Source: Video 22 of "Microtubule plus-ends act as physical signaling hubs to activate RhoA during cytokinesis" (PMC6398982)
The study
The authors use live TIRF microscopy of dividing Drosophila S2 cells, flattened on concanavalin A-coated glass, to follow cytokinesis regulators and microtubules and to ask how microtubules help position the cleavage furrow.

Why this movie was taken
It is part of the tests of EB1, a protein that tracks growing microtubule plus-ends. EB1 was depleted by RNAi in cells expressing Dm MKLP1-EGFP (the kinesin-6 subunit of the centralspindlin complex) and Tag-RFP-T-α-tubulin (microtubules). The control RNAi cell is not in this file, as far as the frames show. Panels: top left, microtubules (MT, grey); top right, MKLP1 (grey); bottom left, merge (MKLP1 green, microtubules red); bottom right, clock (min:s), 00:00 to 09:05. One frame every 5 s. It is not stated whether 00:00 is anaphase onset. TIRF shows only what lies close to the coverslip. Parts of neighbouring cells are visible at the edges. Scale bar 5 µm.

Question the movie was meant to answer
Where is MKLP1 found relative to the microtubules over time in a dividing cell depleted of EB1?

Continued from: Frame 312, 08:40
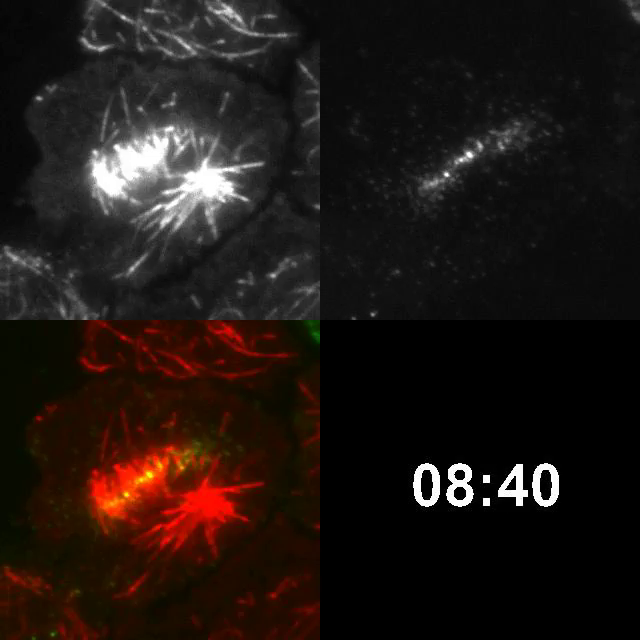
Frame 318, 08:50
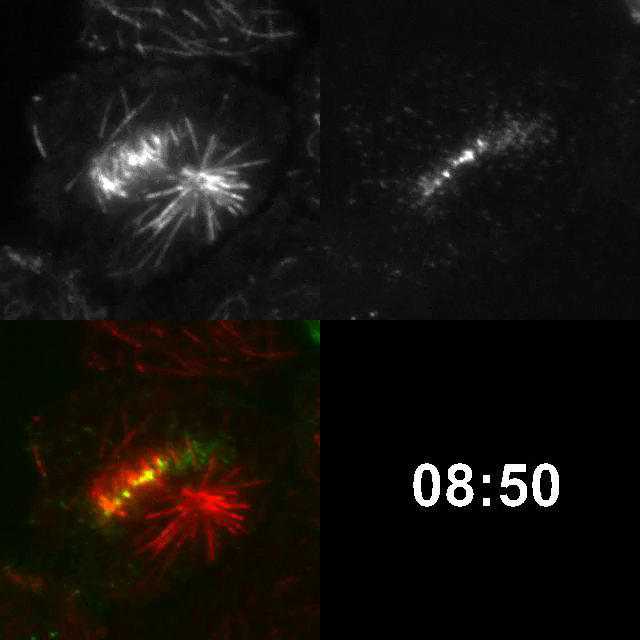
The cell strengthens centralspindlin focusing on the central spindle while the pool beyond it stays loose. By 08:50 the MKLP1 foci on the middle bundles are brighter and partly joined, consistent with clustering on antiparallel overlaps, though such brightening has faded before. The looser patch keeps its scattered texture but is no wider across the equator than at 08:40. A microtubule now runs through that patch, visible by 08:45 and slightly longer at 08:50. A few puncta overlap its outer part at 08:45, but by 08:50 MKLP1 no longer lines up along it, and no cap persists at its end. This weakens the idea that any local microtubule can focus the pool; antiparallel bundling may be what is needed.

The nearer aster sends more and longer spokes toward the adjacent cell margin by 08:45, before tubulin dims everywhere, so growth persists after EB1 depletion. At the far polar margin, a curved segment appears along the cell edge at 08:50, probably a microtubule entering the TIRF layer. None has an obvious MKLP1 cap, and no clear furrow is visible.

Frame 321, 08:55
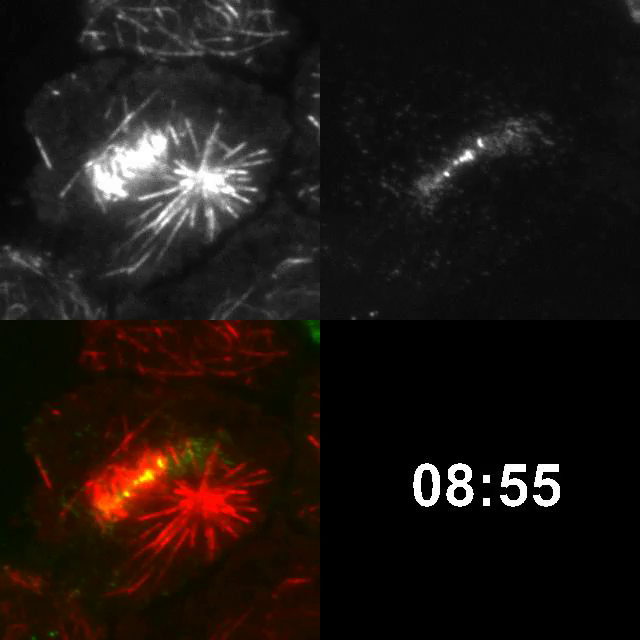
The cell keeps centralspindlin concentrated on the central spindle, though not evenly. The joined MKLP1 foci on the middle bundles persist and one nearer the loose patch now stands out, while those at the opposite end have dimmed. The strengthening I reported at 08:50 has therefore not spread along the row, and this looks more like redistribution within a retained pool.

From the nearer aster, one spoke now reaches the outer part of the loose patch. Its tip is roughly 1 µm farther out than five seconds ago, fast for growth alone, so brighter tubulin or entry into the TIRF layer probably contributes. MKLP1 neither caps it nor visibly aligns along it, so simple contact again fails to focus the pool. At the far pole, both ends of the segment by the cell edge have shifted the same way, consistent with sliding or with growth at one end and loss at the other. The neighbours' tubulin brightens too, so the solid midzone shows no assembly. No clear furrow is visible.

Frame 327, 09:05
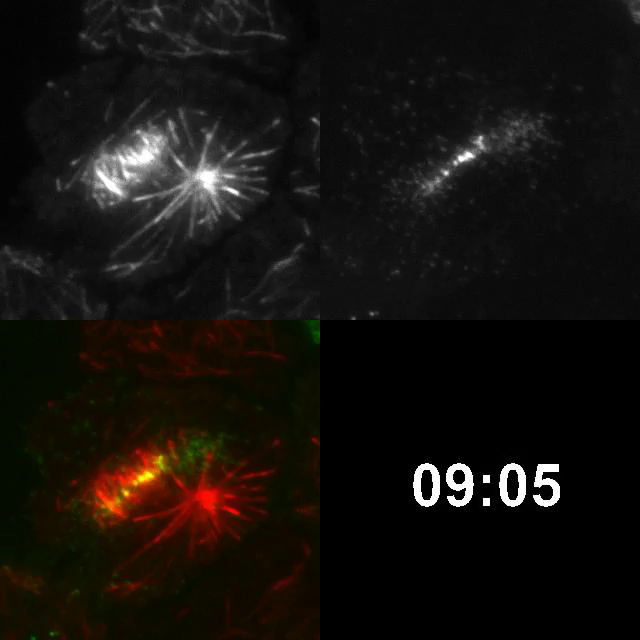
The cell ends the movie with centralspindlin held at its equator. MKLP1 foci form a fairly continuous row across the antiparallel bundles, so the focus that stood out at 08:55 has not kept its lead. The patch beyond remains loose puncta, even with an astral spoke inside it.

The nearer aster still extends. Its spoke aimed at the near end of the bundles reaches them by 09:05 despite dimmer tubulin, which favours growth. A longer spoke toward the equatorial margin appears by 09:00, probably partly by entering the TIRF layer. At the far pole, the segment by the cell edge shifts about its own length by 09:00, too fast for growth and more like sliding, then shrinks to a stub.

No MKLP1 tip caps or clear furrow are visible. Equatorial gathering thus seems possible after EB1 depletion, while absent caps fit lost tip recruitment, a link that needs the control and proof of depletion.

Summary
Centralspindlin can both mark the equator and crosslink antiparallel microtubules, linking the spindle to Rho-driven furrowing. At 00:00, MKLP1 was scattered as puncta across the cell base, with one brighter cluster on a microtubule bundle. From about 00:30 it gathered into patches, which joined into a ragged equatorial band by 01:20, probably after anaphase onset; the band's flanks narrowed by 01:40. Asters appeared on both sides of the band, one clearly by 03:15 and a sparser one by 04:15–04:25, supporting its equatorial identity.

The central spindle brightened from about 03:45. MKLP1 first accumulated on it without narrowing, in a zone about 1.5 µm wide, then sharpened from about 05:35 to under 1 µm by 07:40 as its signal more than doubled. It formed a row of foci by 07:10, fairly continuous at 09:05, while a looser pool persisted beyond the bundles. The nearer aster became a broad array by 09:05. Many tubulin brightness jumps also affected the neighbours, so they did not show assembly. No clear furrow formed.

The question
In this EB1-RNAi cell, MKLP1 moves from dispersed puncta to the equator, then concentrates on central spindle bundles (01:20, 04:50, 06:40, 08:35, 09:05). A loose pool remains where few microtubules are visible. Astral microtubules carry little MKLP1 and show no obvious tip caps, even when they enter that pool (08:55, 09:05).

An untreated MKLP1 cell from the same study looks very different: bright caps sit on polar and equatorial tips by about 2 min, on roughly a fifth of detectable microtubule ends, against almost none of the astral ends here. Equatorial and midzone gathering can therefore occur under this RNAi, while tip accumulation is missing, as expected if MKLP1 needs EB1 to build up at tips. The matched RNAi control, proof of depletion, more cells and an anaphase marker are still needed.

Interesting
1. MKLP1 is tight on bundles but loose beyond them, which could mean separate midzone and cortical pools. The pattern is clear; cortical binding is uncertain because deeper microtubules are invisible. Photobleaching recovery, acute microtubule depolymerization and membrane-binding mutants could test it.

2. The loose pool shifts by roughly 1.5–2 µm toward the nearer aster between about 04:50 and 08:35, bending the band. This could reflect cortical flow, selective loss from its far side, or guidance by the aster. I am fairly sure of the shift, but not its cause. Tracking MKLP1 with myosin and ablating that centrosome could separate these.

3. No furrow is visible more than seven minutes after the band forms. Rho activation or ingression could be delayed, but adhesion or furrowing above the TIRF layer could hide it. I am confident only about the basal view. Rho and myosin reporters, chromosome imaging and confocal stacks in matched controls would help.

